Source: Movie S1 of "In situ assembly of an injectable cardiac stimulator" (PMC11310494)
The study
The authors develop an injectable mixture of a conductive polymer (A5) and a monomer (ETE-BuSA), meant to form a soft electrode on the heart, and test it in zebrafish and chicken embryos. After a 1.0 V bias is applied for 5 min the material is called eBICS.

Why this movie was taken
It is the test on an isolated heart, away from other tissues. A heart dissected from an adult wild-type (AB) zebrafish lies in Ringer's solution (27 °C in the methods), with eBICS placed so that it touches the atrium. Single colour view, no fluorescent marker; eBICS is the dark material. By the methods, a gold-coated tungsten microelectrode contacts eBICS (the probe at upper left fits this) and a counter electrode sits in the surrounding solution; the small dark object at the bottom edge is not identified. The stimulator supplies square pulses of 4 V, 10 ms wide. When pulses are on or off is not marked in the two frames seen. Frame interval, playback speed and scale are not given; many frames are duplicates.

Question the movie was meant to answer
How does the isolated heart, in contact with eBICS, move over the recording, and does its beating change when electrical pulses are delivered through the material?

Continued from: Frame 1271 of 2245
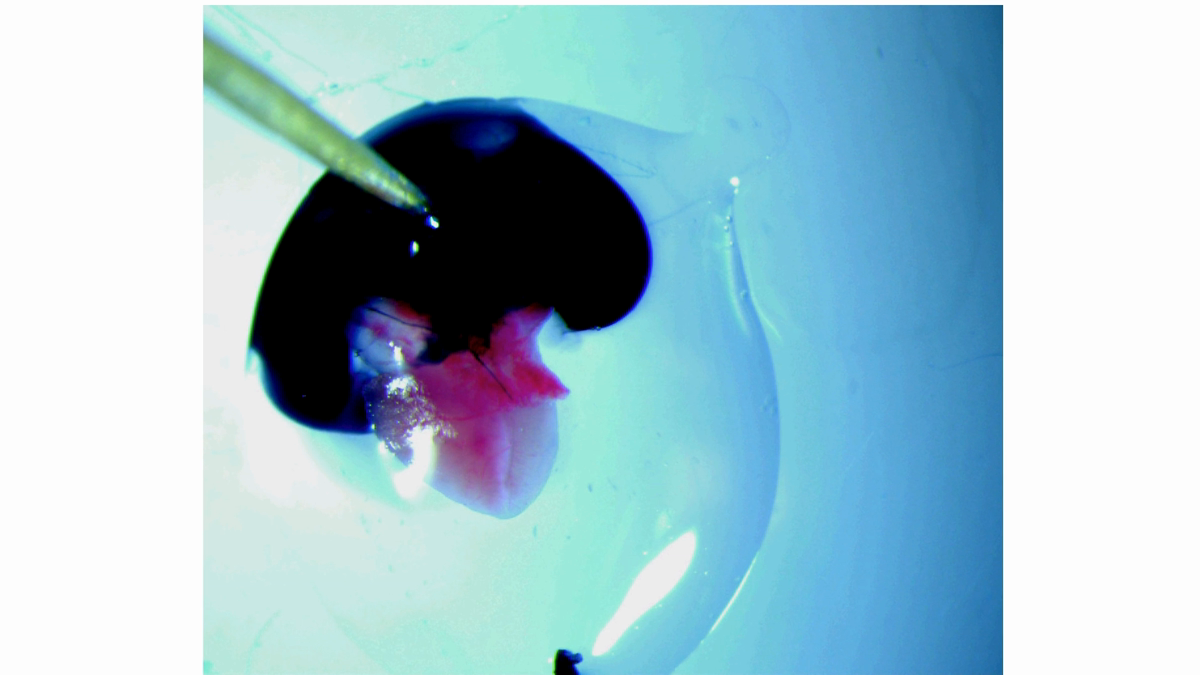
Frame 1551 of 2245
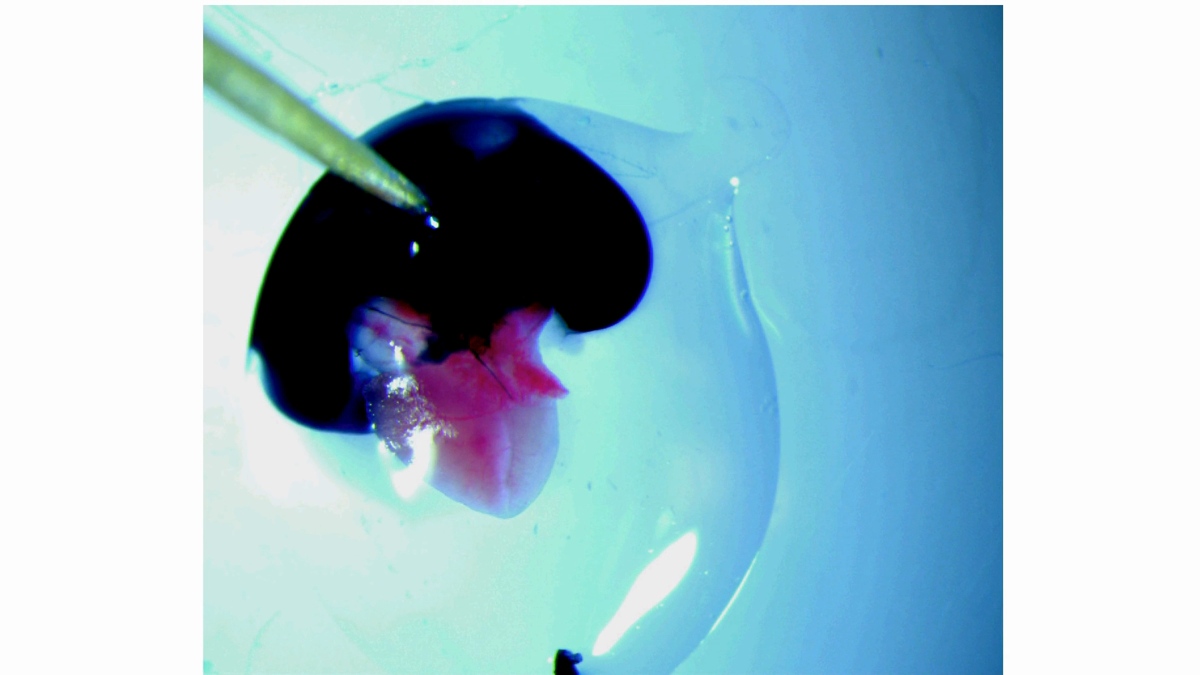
The heart continues by itself, a little faster than just after stimulation. Nine beats occur in this stretch, separated by 16 to about 36 frames and averaging about 30. Most rests lie in a narrower range than before, apart from one close pair of beats.

The atrium clearly contracts before the ventricle in two of these beats: its corner draws in and its wall folds, and in the next distinct image it is spread again while the ventricle is partly smooth. In two others a slight puckering of the atrium comes one image before the ventricle smooths. The rest are caught as full ventricular systole, with the crease gone and the apex drawn toward the base. No beat shows the reverse order.

The pacemaker may be recovering from the fast drive, or the preparation may be warming or drifting; nothing here separates these. The close pair could be an extra beat or ordinary irregularity. Even so, the rhythm stays well below the stimulated one and lacks its strict regularity. The ventricle is slack and creased in the current frame.

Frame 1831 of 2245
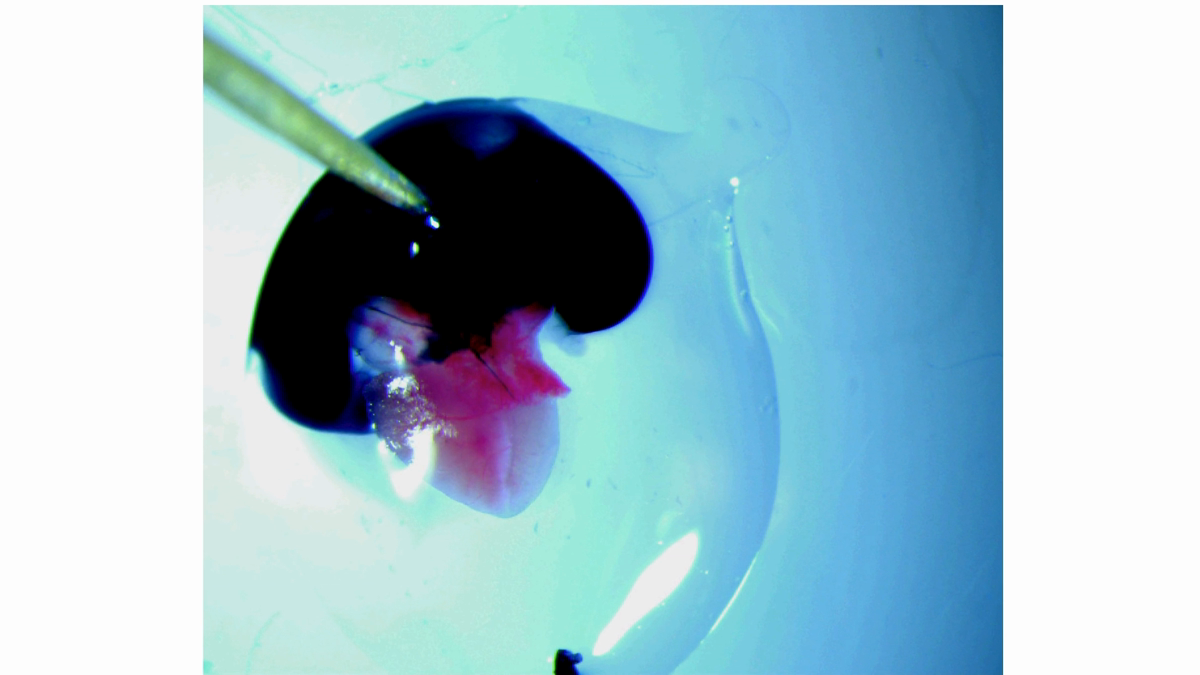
The heart keeps up its own rhythm, with nine beats separated by 16 to 40 frames and averaging about 29. In three of them the atrium is caught contracting over a slack or barely shortening ventricle, and the ventricle smooths in the next distinct image. One more beat shows both chambers shortened together. The others are full ventricular systoles with the apex and free side drawn in. Both chambers are at rest in the current frame.

Each atrial contraction caught over a slack ventricle is followed by a ventricular one, so the atrioventricular canal is conducting these impulses; no block is seen. The repeated sequence points to a pacemaker at or near the atrium rather than a focus in the ventricle. In adult zebrafish the pacemaker cells form a ring around the venous pole [PMC3473062], which here probably lies near or under eBICS.

The slow quickening since stimulation ended continues slightly. It has not restored the stimulated rate, so it does not weaken the case for pacing, but it shows that the baseline itself drifts.

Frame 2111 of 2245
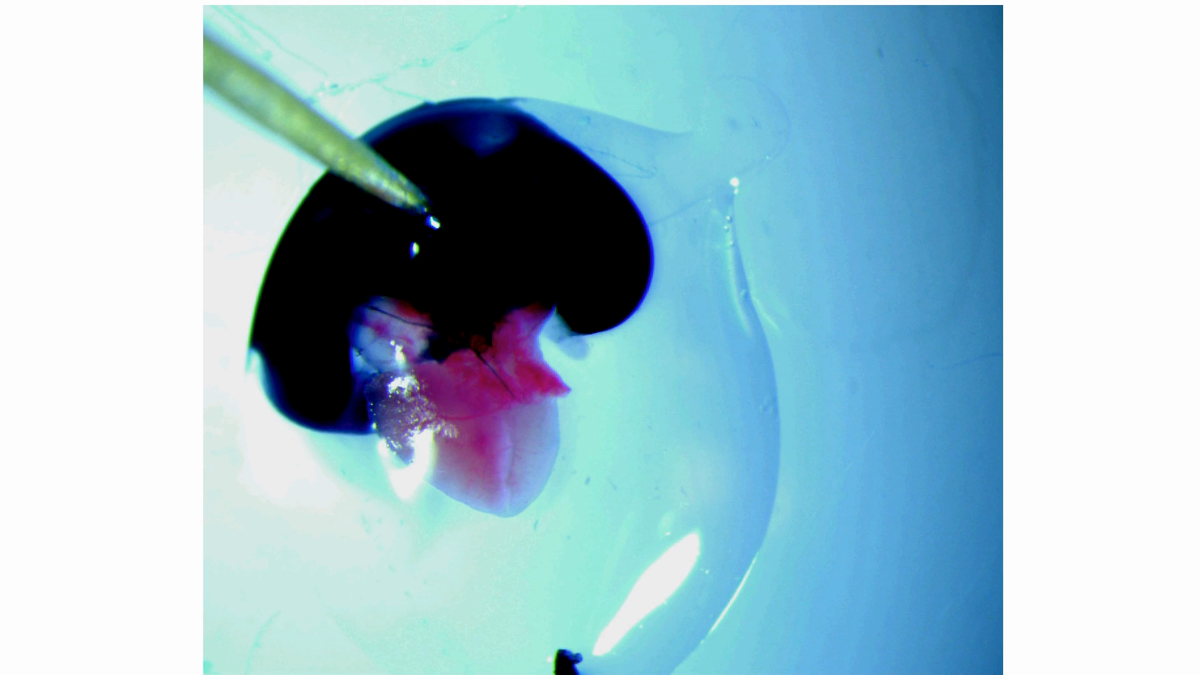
The heart beats steadily by itself, slightly faster than before. Eleven beats occur in this stretch, separated by 16 to 36 frames and averaging about 26. Most are caught as full ventricular systole: the wall smooths, the crease goes and the apex draws toward the base. In two late beats the atrium contracts first over a slack ventricle, with its corner pulled in and its wall folded, and the ventricle follows in the next distinct image. In two early ones the chambers are seen shortened together.

The pacemaker has therefore been quickening gradually since stimulation ended, perhaps as suppression wears off or as temperature changes. Fatigue is unlikely, because the beats become more frequent and the ventricle still shortens strongly. The resting ventricle drifts only slightly in shape.

This unstimulated rhythm remains at little more than half the stimulated rate and is still uneven. The fast rhythm under the symbol thus stands apart from the heart's spontaneous range on average, although some single intervals overlap. Both chambers are relaxed in the current frame.

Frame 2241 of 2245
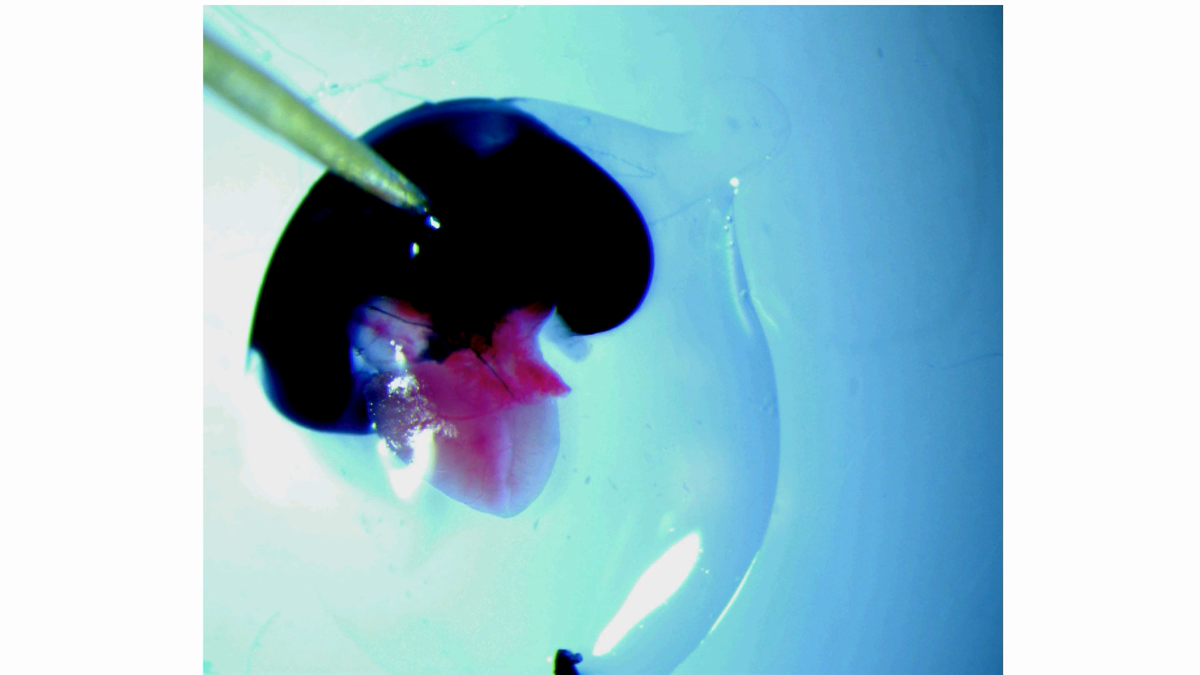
The heart ends the movie beating by itself in normal order. Four more beats occur, 16 to 36 frames apart, with no stimulation symbol. Two are seen as full ventricular systole. In the third the atrium's corner draws in over a slack ventricle, and the ventricle smooths in the next distinct image. In the last, both chambers are shortened together before the ventricle slackens and rests. The heart still has working excitation, conduction and relaxation after the pulses.

Overall, the heart beat about once every 35 frames before the symbol, at least once every 14 frames during it, and about once every 40 frames just afterwards, quickening later to about 26. The stimulated beats were also far more regular. This strongly suggests that pulses through eBICS paced the heart and that the effect was reversible.

One-to-one capture stays unproven because the pulses are not marked. The path is also open: the atrium contracted in some stimulated beats, but current could have reached the ventricle as well. Systole itself is read from wall shape, not from pressure or calcium.

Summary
An isolated adult zebrafish heart beats without nerves or circulation, presumably through its own pacemaker cells. Times are frame numbers, because the real time scale is unknown; each distinct image lasts about six frames. In each beat the ventricle passes from a slack, lengthwise-creased diastole (frame 391) to a smooth, drawn-in systole (frames 1 and 501) and back. Where the sequence is caught, the atrium shortens first over a slack ventricle and the ventricle follows in the next image (69 to 73, 393 to 397, 1041 to 1045, 1737 to 1741). Before stimulation the heart beats unevenly, 24 to 56 frames apart and about every 35 on average. The stimulation symbol is on from about 601 to 981. Soon after it appears the beat becomes fast and regular, close to every 14 frames or possibly every 10, and the fast rhythm ends near 949. The next beat comes at 1005. Spontaneous beating then resumes about every 40 frames until 1271 and quickens gradually to about every 26 by 2111. The heart is still beating shortly before the end, with its last beat near 2209.

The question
The movie largely answers it. The heart in contact with eBICS beats throughout, atrium before ventricle. Its rhythm changes when pulses are marked: the rate rises at least 2.4-fold, the uneven intervals become nearly clock-like, and both changes reverse afterwards. This is strong evidence that stimulation paced the heart. The first contraction under the symbol, at 601, is probably spontaneous, and the fast rhythm stops about 30 frames before the symbol goes, so the symbol marks the pulses only roughly. One-to-one capture is not shown, because single pulses are not marked and there are only about two distinct images per stimulated beat. The route is not settled either: the atrium contracts in some stimulated beats (649, 681, 721), but current spreading to the ventricle is not excluded. The movie also has no control without eBICS in this heart.

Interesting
1. During stimulation the atrium is never caught shortening over a fully slack ventricle, although this is common in spontaneous beats. If the heart beat every 10 frames, the atrium still led; if every 14, the ventricle led and the atrium followed. Confidence that the order changed is low. Faster imaging with a pulse marker, or voltage imaging of both chambers, would decide.

2. Spontaneous intervals before the symbol are uneven, from 24 to 56 frames, with no hidden beats evident in the longer rests. Injury at the venous pole, loss of nerves or contact with eBICS could each make the pacemaker irregular. Confidence is high for irregularity, low for its cause. Long recordings of hearts with and without eBICS would separate these.

3. After stimulation the rate starts near its earlier value and slowly rises, from about one beat in 40 frames to one in 26. Recovery from mild suppression or warming are both possible. The first pause, 56 frames, lies within the spontaneous range, so strong overdrive suppression is unlikely. Repeated paced and sham runs at controlled temperature would test this.

